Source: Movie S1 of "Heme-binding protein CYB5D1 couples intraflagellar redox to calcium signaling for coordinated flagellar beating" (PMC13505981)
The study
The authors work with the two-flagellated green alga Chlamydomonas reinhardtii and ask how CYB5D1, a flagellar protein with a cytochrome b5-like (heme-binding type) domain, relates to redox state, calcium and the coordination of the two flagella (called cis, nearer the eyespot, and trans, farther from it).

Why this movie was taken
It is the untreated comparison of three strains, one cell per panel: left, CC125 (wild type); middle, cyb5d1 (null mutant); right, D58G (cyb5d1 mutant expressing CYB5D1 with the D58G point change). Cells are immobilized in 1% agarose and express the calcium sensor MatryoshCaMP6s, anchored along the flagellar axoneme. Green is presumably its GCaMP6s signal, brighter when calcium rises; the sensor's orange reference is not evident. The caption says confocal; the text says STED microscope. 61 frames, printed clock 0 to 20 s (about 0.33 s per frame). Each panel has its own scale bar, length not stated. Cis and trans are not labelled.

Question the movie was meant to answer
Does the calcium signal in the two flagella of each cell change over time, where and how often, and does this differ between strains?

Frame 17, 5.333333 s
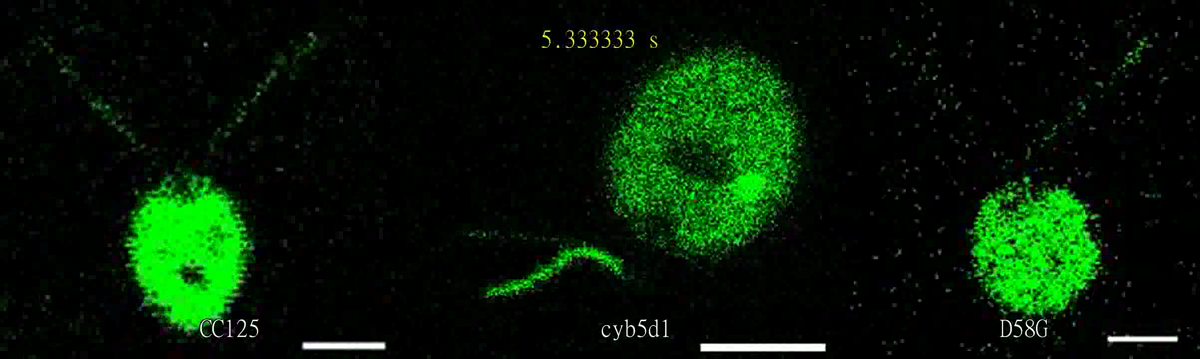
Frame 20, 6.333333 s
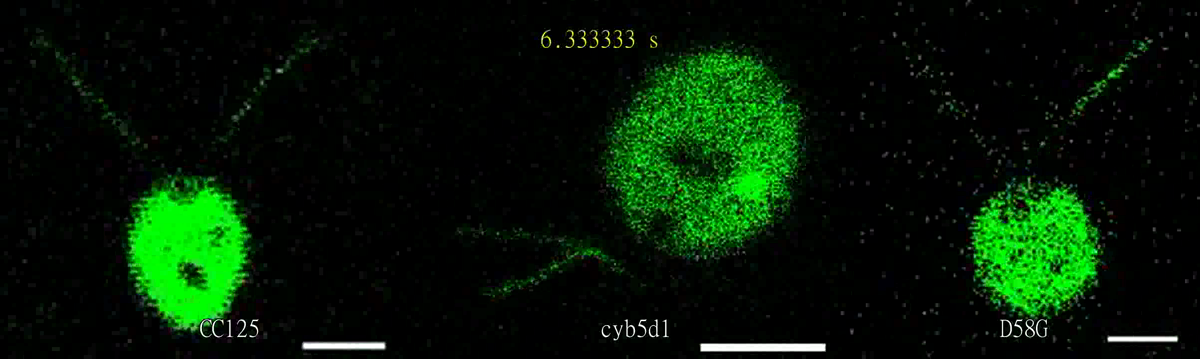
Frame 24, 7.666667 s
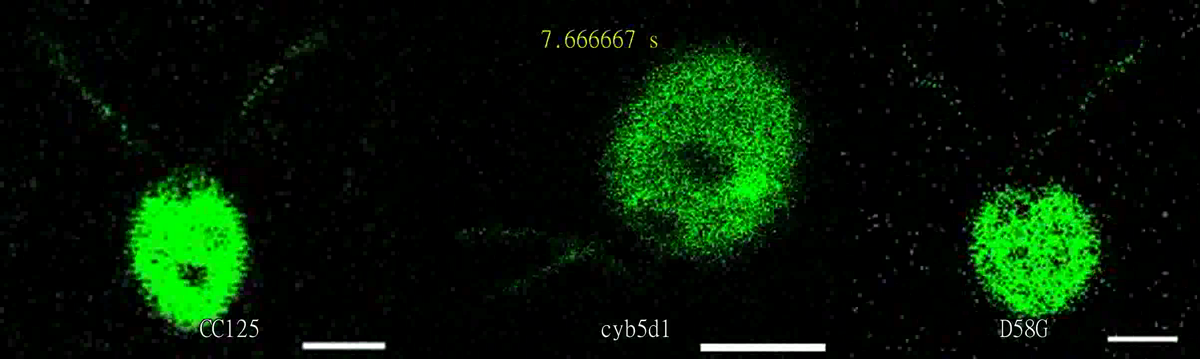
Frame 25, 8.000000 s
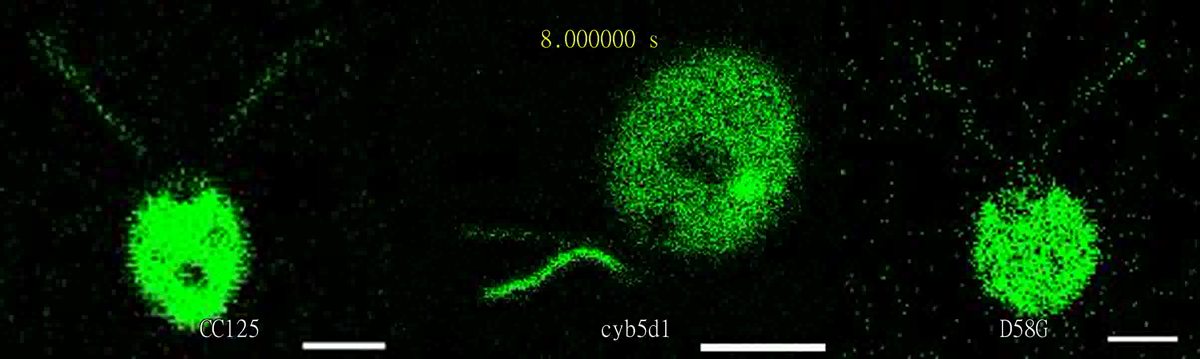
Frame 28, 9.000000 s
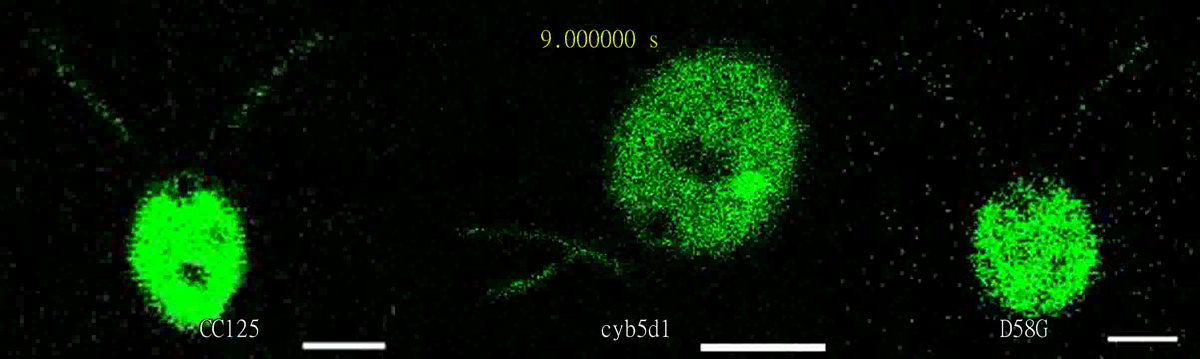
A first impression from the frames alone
A dark compartment next to the flagellar bases fills, vanishes and refills, like a contractile vacuole cycle. Seen: a signal-free pocket at the flagellar end of the cyb5d1 body is slight or absent at the start and clear from about 4.3 s. It is large enough to notch the outline at 10.7-12.3 s, gone by 13.0 s, absent or slight through 15.7 s, and back by 19-20 s. Established: Chlamydomonas has anterior contractile vacuoles that fill slowly and discharge fast. Inference: the sensor is excluded from a filling vacuole, which empties between 12.33 and 13.0 s. The earlier notes missed this. It shows the cell is osmoregulating and gives an internal physiological clock in the same movie as the calcium firing. Focus drift is less likely because slow growth and abrupt loss are followed by regrowth in the same place.

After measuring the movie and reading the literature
Alga's water-pumping vacuole seen filling and emptying
In one mutant cell a dark bubble beside the flagellar bases slowly grows, vanishes within about a third of a second and regrows, as the well-known water-expelling contractile vacuole of this alga does.

Chlamydomonas bails out water with two contractile vacuoles near the flagellar bases (PMC7372795). The first reader proposed that a dark pocket at the anterior edge of the cyb5d1 cell in Movie S1 is one. No membrane marker, transmitted light or osmotic test exists here, so the behaviour is seen and the identity inferred.

In this one cell the pocket's intensity relative to the body falls from 0.56 to about 0.15 near 12 s, jumps from 0.21 to 0.48 between frames 38 and 39 (12.33 to 12.67 s), and falls again to about 0.25 by 20 s. Both falls are monotonic (Spearman -0.90, -0.92). The jump is the largest step in the cell (0.36 against 0.22) and unlikely in autocorrelated noise (p = 0.002). Body shifts are at most one pixel. Body area outside the pocket does correlate modestly (+0.43), so a small focus or shape contribution remains possible, but it does not explain a local one-frame step. Filling is already under way at frame 1, earlier than first reported. One full collapse was recorded.

To count repeats I applied one test to 16 cells in six movies. Eight of 16 have their largest brightening step at the anterior with falling trends, and five of these (S1 cyb5d1, S1 D58G, S5 D58G, two S6 D58G) have no matching darkening step. The reversed control passes in 3 of 16. One of the eight, S4 D58G, is a bright event rather than a vacuole. Among five cyb5d1 cells only S1 passes; S4 fails because of its trend, although its trace shows two collapses 49 frames apart. The criteria were set after seeing traces, and several cells, including wild type, are not significant against noise. The repeat is suggestive. For the S1 cell alone I put contractile vacuole at about 93%.

The source text and supplement passages searched do not mention vacuoles, and Figs. S9, S10, S11, S13 and S14 show none. Main Fig. 5 could not be opened. The nearest paper, PMC5111745, already measured vacuole discharge from cytosolic fluorescence together with calcium, with a 21.8 s interval and no direct correlation. What is left is one more cell, in a mutant. Any effect of cyb5d1 on the cycle, or coupling to flagellar firing (r = -0.19 here), is untested. Times depend on a printed clock of 3 frames per second, while the methods state 5.22. The finding is real, very probably correctly explained, and ordinary.

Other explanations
Focus or stage drift: shifts at most 1 px and the step is local, although body area outside the pocket correlates +0.43; about 3%. Cell rotation or flagellar tugging carrying a static notch into view: would not naturally give slow fall, one-frame recovery and regrowth, but cannot be fully excluded in one optical plane; about 2%. Calcium dip then spike in anterior cytoplasm: pocket falls near background and r with the flagellum is -0.19, but without the orange reference it is not fully excluded; about 1%. Noise or compression: rejected for this cell, under 1%. Not rejected for others: surrogate jump p is 0.21 for S1 CC125, 0.16 for S1 D58G, 0.15 for S5 cyb5d1 and 0.06 for S4 cyb5d1 and S5 D58G.

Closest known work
Nearest: PMC5111745 (opened). Vacuole activity in Chlamydomonas from Texas Red intensity in a region at each vacuole, alongside calcium imaging; mean systole interval 21.8 s; no direct correlation between cytosolic calcium elevations and systole. Same organelle and readout; differs in dye, strain (CC1021) and osmotic shock. PMC7372795 (opened): two anterior vacuoles near the flagellar base pulsate alternately; cycle altered by nitrogen starvation and in kcn11. PMC4248701 (cited in PMC5111745) could not be opened. Left as new: only that one cyb5d1 cell carrying an axonemal GCaMP sensor shows the cycle.

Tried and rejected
First control ring lay in background because the mask excluded the pocket; redone with a convex-hull body. Some of the redone ring sites overlap the pocket and share its jump. The first scan of other movies chose sites by eye among noise, frozen panels and a crop jump at S3 frame 57; replaced as the repeat count by the uniform test. S2 D58G passes that test narrowly (0.13 against 0.11) but also passes its control. The earlier statement that S6 gives no clear case was wrong under this test, and the use of S5 cyb5d1 as a repeat is withdrawn. S4 D58G frame 47 is a brightening above body level, not a discharge. The S4 flagellar trace was contaminated by caption text or a moving flagellum and not used. First script failed on an import.

